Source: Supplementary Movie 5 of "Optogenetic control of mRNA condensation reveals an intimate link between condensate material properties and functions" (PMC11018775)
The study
The authors use blue light to make an engineered protein, optoMCP-FUS (an MS2-loop-binding coat protein, light-sensitive Cry2, mCherry and the disordered FUS N-terminus), form condensates in living cells. They test how these condensates affect chosen mRNAs carrying MS2 loops.

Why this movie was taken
It is part of the fast two-colour imaging of individual mRNAs near condensates. A live immortalised mouse embryonic fibroblast has its endogenous c-Fos gene tagged with 12 MS2/PP7 loop repeats. mRNAs are labelled through the PP7 loops by stdPCP-stdGFP (GFP channel); optoMCP-FUS is in the mCherry channel. Display colours are not stated for this movie; green is probably mRNA and magenta optoMCP-FUS, with overlap whitish. The cell is under blue light (the Methods give 30 s of activation before tracking) and imaged every 50 ms. The printed clock runs from 0 to 10 sec. Images were walking-averaged, bleach-corrected and drift-corrected. Single small field; scale bar 2 µm.

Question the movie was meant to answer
How do the positions of the mRNA and condensate signals relate to each other over several seconds?

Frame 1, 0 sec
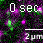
The system is a pair of RNA-binding proteins meeting on the same transcript in a living fibroblast. Each tagged c-Fos mRNA carries MS2 and PP7 loops: stdPCP-stdGFP sits on the PP7 loops and reports the RNA, while the MS2 loops offer docking sites for optoMCP-FUS. Blue light makes Cry2 oligomerise, and the disordered FUS segments then add weak, multivalent contacts that gather the protein into condensates. c-Fos is normally a short-lived, rapidly induced message, so holding it in a condensate could change its movement and its use. This movie asks whether mRNA and condensate stay together as both jiggle over seconds.

Activation should already have begun, and optoMCP-FUS is indeed concentrated in several compact puncta above a diffuse background. Their association with RNA is uneven. One bright, elongated mRNA signal, perhaps more than one transcript or one blurred by motion during averaging, partly overlaps a weaker optoMCP-FUS patch that extends from its flank. A smaller mRNA spot just beside it has little mCherry, and the strong central punctum has no clear GFP, so it may hold other RNAs or only protein. The offset pair could reflect surface binding, but one frame cannot separate that from chance proximity at diffraction-limited resolution.

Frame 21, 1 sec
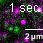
Transcripts in this small patch of cell differ sharply in mobility, as expected if some are tethered and others diffuse freely. The bright c-Fos mRNA signal rounds up from its elongated shape and travels about half a micrometre in 0.7 s, crossing from one flank of the weak optoMCP-FUS patch to the other while the patch itself stays put. It then disappears within about 0.25 s, leaving the faint patch behind. That is too abrupt for ordinary decay, and many PP7-bound GFPs would have to bleach together, so the RNA probably left the thin focal plane. It passed across that faint patch without being firmly held by it.

Its smaller neighbour barely moves and now shows slight mCherry overlap, perhaps from optoMCP-FUS on its own MS2 loops, or from attachment to something else, such as polysomes or cytoskeleton. A blurred, fast mRNA signal appears beyond it. The central condensate stays almost fixed and still lacks clear GFP, whereas the upper condensate near the field's edge keeps mRNA signal on or within it throughout, making it the best candidate here for a stable pair.

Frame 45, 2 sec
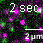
Being near a condensate is not enough to capture an mRNA. The blurred, fast c-Fos transcript drifts toward the central condensate, comes within about 0.8 µm of its centre, then dims while passing sideways at roughly that distance. The condensate barely moves and gains no clear GFP. The transcript shows little mCherry, so it may carry too few optoMCP-FUS molecules to be held, or its path may lie at another depth.

The upper condensate does the opposite: its mRNA signal stays with it as both shift slightly together, biased to one flank. That strengthens the case for real attachment, perhaps at the surface. At the lower left, an mRNA lingers beside another condensate but ends farther from it, suggesting a loose or chance pairing.

The slow small mRNA remains confined with its GFP little changed, while the optoMCP-FUS signal over it begins to rise out of the noise. Its MS2 loops may be recruiting coat protein that light then oligomerises. Another mRNA brightens farther left, and a small optoMCP-FUS punctum sharpens; entry into focus could explain both, though the punctum might also be growing.

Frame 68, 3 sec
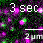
A c-Fos mRNA now arrives at the central condensate and moves along its edge without visibly entering it. For most of this interval only a faint mRNA signal lies 0.7 to 0.9 µm away. Then, in about 0.3 s, a transcript brightens as it closes in and touches the condensate's flank, so lateral diffusion brings it there, probably together with entry into focus. Within another 0.2 to 0.3 s it travels about 0.4 µm around to the far end of the same side, while the condensate hardly moves. Its centre never comes closer than about 0.2 µm, and the overlap is confined to the shared border, where optical blur contributes. This fits weak, renewable contacts at the surface, perhaps between optoMCP-FUS already on its MS2 loops and FUS segments in the condensate, but a brief passing encounter, or the arrival of a second transcript, remains possible.

The upper condensate keeps its mRNA signal, now more fully overlapping, so the flank bias was not fixed. The slow small mRNA stays confined and continues to gain optoMCP-FUS, and the small punctum near it brightens slightly, so condensation is probably still under way.

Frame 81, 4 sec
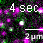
The central condensate now has a c-Fos mRNA fully overlapping it, and the two reach that state by back-and-forth motion rather than one smooth approach. The mRNA swings partly over optoMCP-FUS; then the condensate jumps about 0.2 µm away within roughly 0.15 s, so their centres separate to about 0.4 µm. The condensate comes part of the way back and the mRNA moves in over the last quarter second, until the two signals share a centre. Both partners therefore travel. About a second of contact makes a chance pass less likely and fits several weak contacts that give way and re-form. FUS-FUS contacts are the likelier weak link, because MS2 loops bind their coat protein with high affinity (PMC6913125). The transcript may have entered a fluid interior, but it could equally have rolled over the surface to lie above or below the condensate; at this size, a projected image cannot tell these apart.

The upper condensate keeps its mRNA, consistent with a persistent attachment. The slow small mRNA remains confined, with optoMCP-FUS overlap that is now clearly above background.

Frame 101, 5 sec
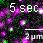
The c-Fos mRNA and the central condensate now travel as a pair, the strongest sign so far of physical attachment. For roughly the first half second their signals share a centre, and during the next third of a second both move about 0.2 µm in nearly the same direction, while the slow small mRNA nearby does not follow. Bulk movement of this patch of cytoplasm therefore does not explain it. Within the pair, the transcript slides outward and ends about 0.15 µm off centre on one flank, still overlapping, so full overlap was not irreversible capture. In other cells, mRNAs at the boundaries of stress granules also follow the granule's movements (PMC10526803). The transcript is probably held by several contacts while others give way. Rolling around the surface explains this simply, though shallow entry and exit, or rotation of the condensate carrying a fixed RNA, remain possible.

The upper condensate keeps its mRNA with no clear change of position. The slow small mRNA stays confined; its GFP is steady while the optoMCP-FUS on it keeps brightening, which favours local accumulation of protein over a shared change of focus.

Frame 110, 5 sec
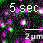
Two more c-Fos mRNAs now sit beside optoMCP-FUS instead of sharing its centre, so edge contact is not peculiar to the central condensate. The slow small mRNA begins almost fully overlapped by its optoMCP-FUS, which is now a distinct small punctum. Over about 0.2 s the GFP and mCherry centres separate to about 0.25 µm, then hold, still touching. Some contacts may have let go while others hold, or the pair may have turned from stacked in depth to side by side, or the two may be starting to part.

To its left, GFP reappears at the flank of another condensate within about 0.2 s and stays there; mRNA signal came and went near this place earlier, so a transcript is probably returning to focus, and lasting attachment is unproven. The central mRNA keeps its flank position. The upper condensate's GFP lies nearly centred on it. A single fixed channel shift therefore cannot produce all these offsets, although those that are clear point a similar way, so a small shift could enlarge them.

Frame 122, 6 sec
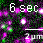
Attachment at the central condensate proves reversible in position but not in contact: the c-Fos mRNA holds its flank for about the first 0.3 s, then its signal and optoMCP-FUS share a centre again. The condensate shifts by about 0.1 µm and the transcript by a similar amount, so realignment is not the RNA's movement alone. Repeated edge-to-centre swings fit a tethered RNA wandering around the surface, or a pair turning together, better than progressive absorption, though brief entry remains possible.

The slow small mRNA also re-overlaps its punctum in mid-interval, then returns to the same flank still touching, so my suggestion that they were parting looks less likely. Its left neighbour likewise alternates between overlap and offset without losing contact, which strengthens the case for attachment there. Probably some of the contacts linking RNA-bound optoMCP-FUS to the condensate hold while others exchange. The condensate below these pairs stays without clear GFP on it, so optoMCP-FUS can persist as a punctum without a detectable tagged mRNA.

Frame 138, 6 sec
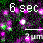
The c-Fos mRNA at the central condensate keeps contact and hardly leaves its centre. It starts almost centred and twice leans about 0.1 µm toward the right or lower right, then partly recentres. Swings this small are close to what can be resolved and do not show a change of side. They fit a firmly held RNA that still jiggles, and do not reveal whether it lies on the surface or inside.

The slow small mRNA wobbles between wider offset and more overlap without letting go of its punctum. Its left neighbour starts mostly overlapped, separates within about 0.1 s, then stays largely on the flank, still touching. Both offsets point the same way, so a local drag or a small channel shift could contribute.

OptoMCP-FUS brightens sharply at the left neighbour and at the upper left, where a condensate without clear mRNA becomes prominent within about 0.4 s; new protein joining it, or entry into focus, could explain this. The condensate below drifts by perhaps a tenth or two of a micrometre, while the nearby mRNA flickers and fades without clearly following it. That favours chance proximity for this pair, in contrast to the persistent contacts above.

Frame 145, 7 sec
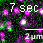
The c-Fos mRNA at the central condensate stays attached and works round to the lower-right side of the surface. After wavering between flank and near-centre for about 0.2 s, its GFP leans outward, leaving optoMCP-FUS exposed on the opposite side. The slow small mRNA does much the same: it first overlaps its punctum more, then separates to a wide offset, with the two signals still touching. The upper-right condensate's mRNA leans a similar way, so a brief local shift between channels could exaggerate all three offsets, though their changing overlap still fits flexible tethering.

The small mRNA's left neighbour loses GFP and optoMCP-FUS signal together, which suggests the pair is leaving focus as a unit rather than coming apart.

Two optoMCP-FUS condensates without clear GFP, above the central one, also move: one shifts by perhaps 0.1 to 0.2 µm, and the elongated one tilts. Local cytoplasmic motion or rearrangement probably moves condensates without a detectable tagged mRNA.

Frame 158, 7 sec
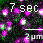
A condensate that had little mRNA now carries it. The optoMCP-FUS condensate at the upper left, already bright, gains c-Fos mRNA signal over roughly 0.4 s, first diffusely, then as a bright spot on its lower flank. The transcript probably arrived and bound through coat protein on its MS2 loops, but the condensate also looks slightly larger, so a bound pair entering focus is equally plausible.

The small mRNA's left neighbour regains GFP and optoMCP-FUS signal within a fraction of a second of each other, supporting a pair that had moved in depth rather than come apart. The slow small mRNA swings from wide offset back into overlap. The upper-right mRNA lies nearly centred on its condensate while the central one keeps to the lower right, so one shared channel shift cannot explain every offset.

Neighbouring condensates also draw together. The small punctum above the slow mRNA, which lay about 0.9 µm from its optoMCP-FUS at 5 sec, is now only about 0.4 µm away, and the lower-left condensate travels about 0.3 µm toward these pairs. The weak mRNA signal below it does not clearly follow, again favouring chance proximity there.

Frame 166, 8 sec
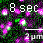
A c-Fos mRNA and its condensate may be parting for the first time. At the slow small mRNA's left neighbour, GFP spreads and weakens over about 0.2 s, then is lost, while the optoMCP-FUS punctum dims briefly and returns without it. After nearly three seconds beside the condensate, the transcript may have let go and diffused away, or the pair may have turned so that the RNA left focus while still attached; loss of signal alone cannot tell these apart.

Beside the central condensate, a faint mRNA signal sharpens within about 0.1 s into a bright, elongated one without clear optoMCP-FUS, probably a mobile transcript entering focus. It is not yet captured. The condensate's own mRNA holds the opposite, lower-right flank, briefly recentring before leaning out again to about 0.2 µm.

The upper-left mRNA keeps its flank position, which favours binding. The lower-left condensate moves up against the small mRNA's punctum, to a centre distance of about 0.5 µm, yet the two stay distinct; contact this brief says little about their fluidity.

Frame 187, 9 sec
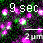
The central condensate keeps its c-Fos mRNA on the lower-right flank for the whole interval, while a second transcript close by is not captured. That mobile mRNA loses its sharp outline within about 0.2 s, wanders diffusely along the opposite flank, nearly touching it, then partly resharpens to the left without gaining clear optoMCP-FUS. Probably it diffuses in and out of focus with too few MS2-bound coat proteins to be held, or passes at another depth.

The slow small mRNA's left neighbour regains GFP overlap for nearly half a second before it weakens again. The RNA may have rebound, or may have rotated into and out of focus while still attached; a lasting release now looks less likely.

The upper-left mRNA holds its lower flank, favouring stable binding. The lower-left condensate separates again from the small mRNA's punctum, so that contact did not lead to fusion. The slow mRNA's own punctum and the small one above it now touch but remain two. A condensate without clear GFP drifts about 0.2 µm toward the central one, again suggesting that movement does not require detectable tagged mRNA.

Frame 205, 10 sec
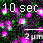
The c-Fos mRNA stays attached to the central condensate while still moving locally. It shifts slightly inward from the lower-right flank, overlaps more in mid-interval and again near the end, then leans out to the right by about 0.2 µm. About seven seconds have passed since it first touched. This fits a transcript whose MS2 loops stay occupied by optoMCP-FUS while individual FUS contacts with the condensate exchange, though rotation of the pair remains possible. The upper-left mRNA keeps to its lower flank, so some attachments change position little over this time.

At the slow small mRNA, the two optoMCP-FUS puncta that drew together over the preceding seconds lie touching, with GFP mainly on the lower one. They have been in contact for about two seconds without rounding into one, which leans against rapid liquid fusion, although they may lie at different depths.

GFP returns to the lower edge of the lower-left condensate after fading, so my chance-proximity reading there is less secure. The free mRNA's signal vanishes for about half a second, then one reappears within about 0.2 µm without optoMCP-FUS and drifts farther left, perhaps the same transcript refocusing.

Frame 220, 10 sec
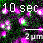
The slow small c-Fos mRNA again swings out from its optoMCP-FUS punctum and returns, as expected for a transcript held by several contacts that do not all give way at once. Its GFP moves to the outer flank of the lower punctum, about 0.3 µm off centre, with weaker signal trailing up beside the upper one, then settles back into near-complete overlap. The trail might be an extended RNA or a second transcript, possibly the free mRNA seen here earlier, but it is close to noise. GFP also appears on the upper punctum at the end, too briefly to prove transfer. The neighbouring condensate drifts about 0.1 µm closer, carrying GFP on its flank, yet all three puncta stay distinct.

The central mRNA stays attached as the movie ends, nearly eight seconds after it first touched, and stretches beyond the lower-right flank to about 0.3 µm from the condensate's centre. The upper-left mRNA seems to move into fuller overlap, but the clock digit lies over that condensate now, so this shift is uncertain.

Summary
Blue light drives Cry2 oligomerisation, and FUS contacts then gather optoMCP-FUS into condensates. These can hold c-Fos mRNA through its MS2 loops, while PCP-GFP on the PP7 loops reports the RNA. At 0 sec the central condensate had no clear mRNA, and around 2 sec a fast transcript passed about 0.8 µm away. At 3 sec an mRNA approached within about 0.3 s and touched its edge, and by 4 sec the two overlapped fully. Contact then lasted to the end, nearly eight seconds in all, while the RNA moved between centre and flank: centred at 4 and 6 sec, lower-right at 8 and 10 sec. The pair's movements were strongly correlated, whereas a nearby mRNA's were not, so the two are probably attached. The upper-right condensate kept an mRNA signal throughout. The slow small mRNA steadily gained an optoMCP-FUS punctum and repeatedly swung out and back. The upper-left condensate gained mRNA signal late in the 7th second, by binding or by entering focus. Other condensates lacked clear mRNA, and a mobile transcript near the central one at 8 sec was not captured. Condensates also brightened over the whole movie. Probably the MS2 loops, which bind coat protein with high affinity (PMC6913125), stay occupied while weaker FUS contacts exchange, keeping the RNA attached but mobile.

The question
The signals stay associated for seconds, but their centres do not stay together. At the central condensate, they were apart at 0 sec, within about 0.06 µm at 4 and 6 sec, and 0.2 to 0.3 µm apart but touching at 8 and 10 sec. After overlapping they did not part by more than about 0.3 µm, whereas in the companion movie of a transient pair (Supplementary Movie 4) mRNA lay up to about 0.7 µm away. The slow small mRNA was offset at 6 and 8 sec and nearly overlapped at the very end. Most late offsets point the same way, so a channel shift of about 0.1 µm could add to them; but offsets at one condensate change with time, which no fixed shift explains. The movie answers the question partly. It shows lasting, flexible attachment, often at an edge, as reported for mRNAs at stress granules and P-bodies (PMC10526803). It cannot separate surface roaming from shallow entry or rotation, because these are projected, near-diffraction-limited, time-averaged signals from a handful of pairs.

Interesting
1. Condensates grow brighter and more numerous during the movie. At the slow small mRNA, optoMCP-FUS above background rose about fivefold by 7 sec while GFP rose at most about 1.6-fold, so refocusing or a common gain is an unlikely full explanation. The mRNA may seed a condensate, or recruit one under continuing light. I am confident of the brightening and moderately sure it is growth. Volumetric imaging of uncorrected intensities, with a light-off control and an mRNA lacking MS2 loops, would test this.

2. Two neighbouring puncta drew together from about 0.9 µm apart at 5 sec, touched by about 8 sec and remained distinct to the end. They could be gel-like, be kept apart by surface RNA, or lie at different depths. My confidence is low over about three seconds of contact. Longer three-dimensional tracking, with FRAP, would help.

3. The central mRNA's offset increased from near zero at 4 sec to about 0.3 µm at 10 sec while the condensate also looked wider. An RNA riding on the surface of a growing condensate would do this; partial anchoring by its loops, a second RNA or motion blur would look similar. My confidence is low, because the condensate's display is saturated. Two-colour labelling of the coding region and the loop array, with super-resolution and translation inhibitors, would distinguish these.

